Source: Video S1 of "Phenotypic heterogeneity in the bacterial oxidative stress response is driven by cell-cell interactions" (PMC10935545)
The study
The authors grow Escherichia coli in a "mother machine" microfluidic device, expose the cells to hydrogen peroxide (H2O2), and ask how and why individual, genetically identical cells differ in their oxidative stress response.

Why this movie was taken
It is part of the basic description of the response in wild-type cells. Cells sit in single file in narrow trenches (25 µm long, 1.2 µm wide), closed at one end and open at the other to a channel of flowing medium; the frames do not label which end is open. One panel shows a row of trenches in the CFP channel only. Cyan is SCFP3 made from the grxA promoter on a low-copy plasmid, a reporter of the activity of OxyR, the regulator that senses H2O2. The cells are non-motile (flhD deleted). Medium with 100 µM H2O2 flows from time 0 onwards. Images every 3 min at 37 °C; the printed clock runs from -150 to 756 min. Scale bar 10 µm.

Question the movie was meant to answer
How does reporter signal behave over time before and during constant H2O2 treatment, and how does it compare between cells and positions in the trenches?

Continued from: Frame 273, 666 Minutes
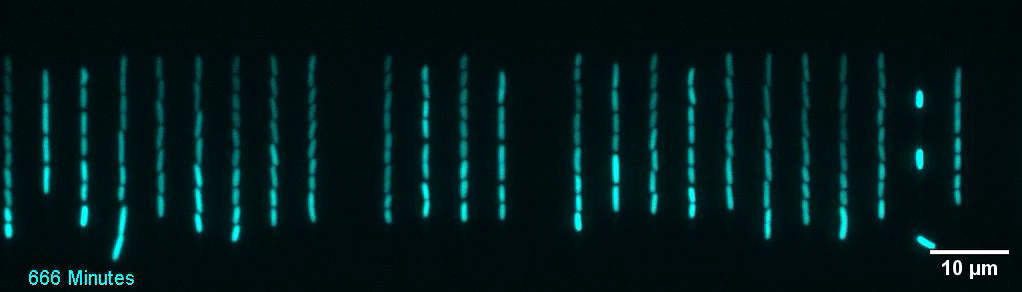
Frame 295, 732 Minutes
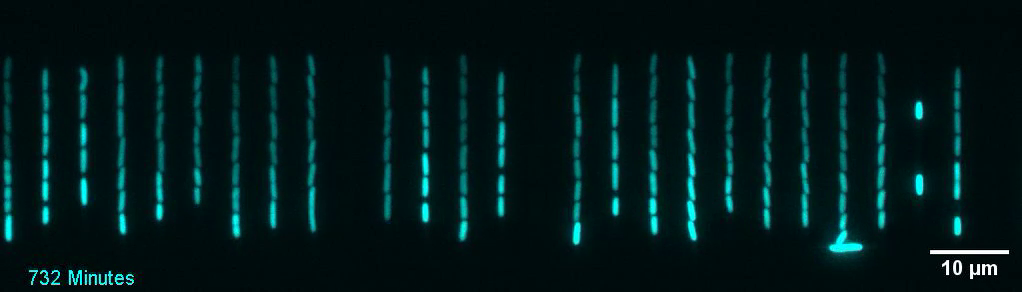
The population keeps its adapted OxyR gradient, but the brightest cells now show that high SCFP3 can accompany either growth or near-arrest. The two survivors in the emptied trench stay intensely bright, barely lengthen in 66 min and drift about 2 µm farther apart, so weak dilution could sustain their signal. The shed cell outside lengthens steadily from about 2.4 to 3.3 µm by 711 min. What is probably the same cell, moved by flow, lies at the next mouth by 720 min and another by 732 min, about 4 µm long and undivided. Its brightness despite growth implies continued grxA transcription.

The file brightest one cell in from its mouth sheds that cell between 699 and 711 min. Its exposed kin are much dimmer and only partly brighter by 732 min, so individual history mattered besides position.

One previously recessed file regains its closed end by 732 min, so that space was not permanently blocked. Its outer half remains bright, so a shortened file alone does not explain its stronger response.

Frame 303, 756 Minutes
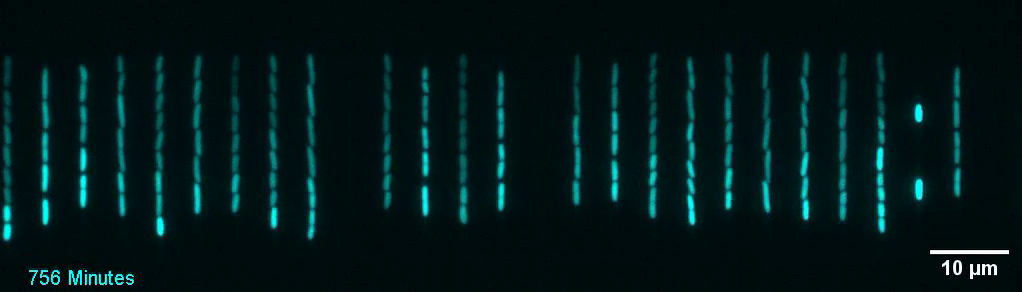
The population ends the movie still adapted after 12.6 h of H2O2, its gradient maintained by continual growth, loss and re-induction. Beside an empty trench, a file that has lost its bright outer cells by 741 min regrows about 25% in 15 min, again a doubling time near 50 min, and its outer cells brighten by 756 min. grxA transcription there must outpace dilution. The end file also loses its bright outer cells by 753 min, but its exposed kin are still dimmer.

Next to the two almost unchanged survivors, a mid-file cell turns intensely SCFP3-positive from about 741 min, brighter than both its dim inner kin and its outer kin. It is pushed about 2 µm outward but barely lengthens, so continued synthesis with weak dilution probably explains its rise better than position, perhaps because it is damaged or scavenges poorly.

The shed cell grows from about 4.1 to 4.6 µm without visible division, then is lost by 753 min. OxyR output thus began basal, surged almost everywhere, then settled low at depth, with exposure, growth and cell history keeping kin different.

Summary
*E. coli* senses H2O2 through OxyR, which when oxidised activates scavenging genes and grxA. The stable SCFP3 reporter records recent OxyR activity minus dilution by growth. From -150 to 3 min output was basal. SCFP3 then rose in nearly all cells, clearly by 12 min, while growth fell by a third to a half for about 10 min and recovered by 30 min, as reported before for sudden 100 µM H2O2 (PMC9827559). By 30 to 42 min most files were already two to three times brighter near the mouth than near the closed end. From about 42 min SCFP3 levelled off or faded near the closed ends, and strongly induced outer cells were shed and often replaced by dimmer kin. The gradient then persisted at a lower level to 756 min. Growth, with doubling times near 50 min, kept clearing bright cells, and newly exposed kin often brightened again within 15 to 30 min. Induced AhpCF and KatG probably explain both the adaptation and the shielding of inner cells, although the movie shows neither enzyme. A few slow or non-dividing cells stayed intensely bright.

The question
The movie answers the question clearly for the overall pattern. Reporter signal is barely detectable before treatment (-150 and -36 min), surges almost everywhere (12 to 30 min), peaks near 40 to 45 min, then declines to a lower, fluctuating level still well above basal (168 to 756 min). Cells near the mouth are brighter than those near the closed end in nearly every file from 30 min onward, typically 2- to 2.5-fold, but neighbouring kin differ and some mid-file cells exceed their outer neighbours (327 and 756 min). One dim outermost cell did not brighten at all while its inner kin did (417 to 432 min). The answer is partial for cause: H2O2, scavengers and plasmid copy number are not measured, and display saturation hides differences among the brightest cells.

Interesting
1. One cell elongated steadily to about 22 µm without visible division, stayed intensely bright, and was lost by 327 min. It may reflect SOS-linked filamentation and failed adaptation. The phenotype is clear but the cause uncertain, since another long cell was less bright and began to constrict (264 to 276 min); an SOS reporter, a sulA deletion and a death stain would test it.

2. Files whose inner ends sit 1 to 2 µm from the closed end tend to be brighter at depth (297, 495 and 756 min). The space is shorter than a cell and can close when a file is compressed, so debris, a dead cell's remains or trench shape could cause it, and fewer cells may shield less. I am moderately sure of the association, which is loose. Phase contrast, a death stain and brightness compared with live-cell number would help.

3. Two survivors in an emptied trench became intensely bright by 642 min and barely lengthened afterwards. Lost collective scavenging, damage or weak dilution could contribute; I cannot separate them. Another file that lost its outer cells by 135 min also slowed and brightened, which favours lost scavenging. Removing kin by laser, or using scavenger-deficient neighbours, while tracking growth and an H2O2 sensor would distinguish these.

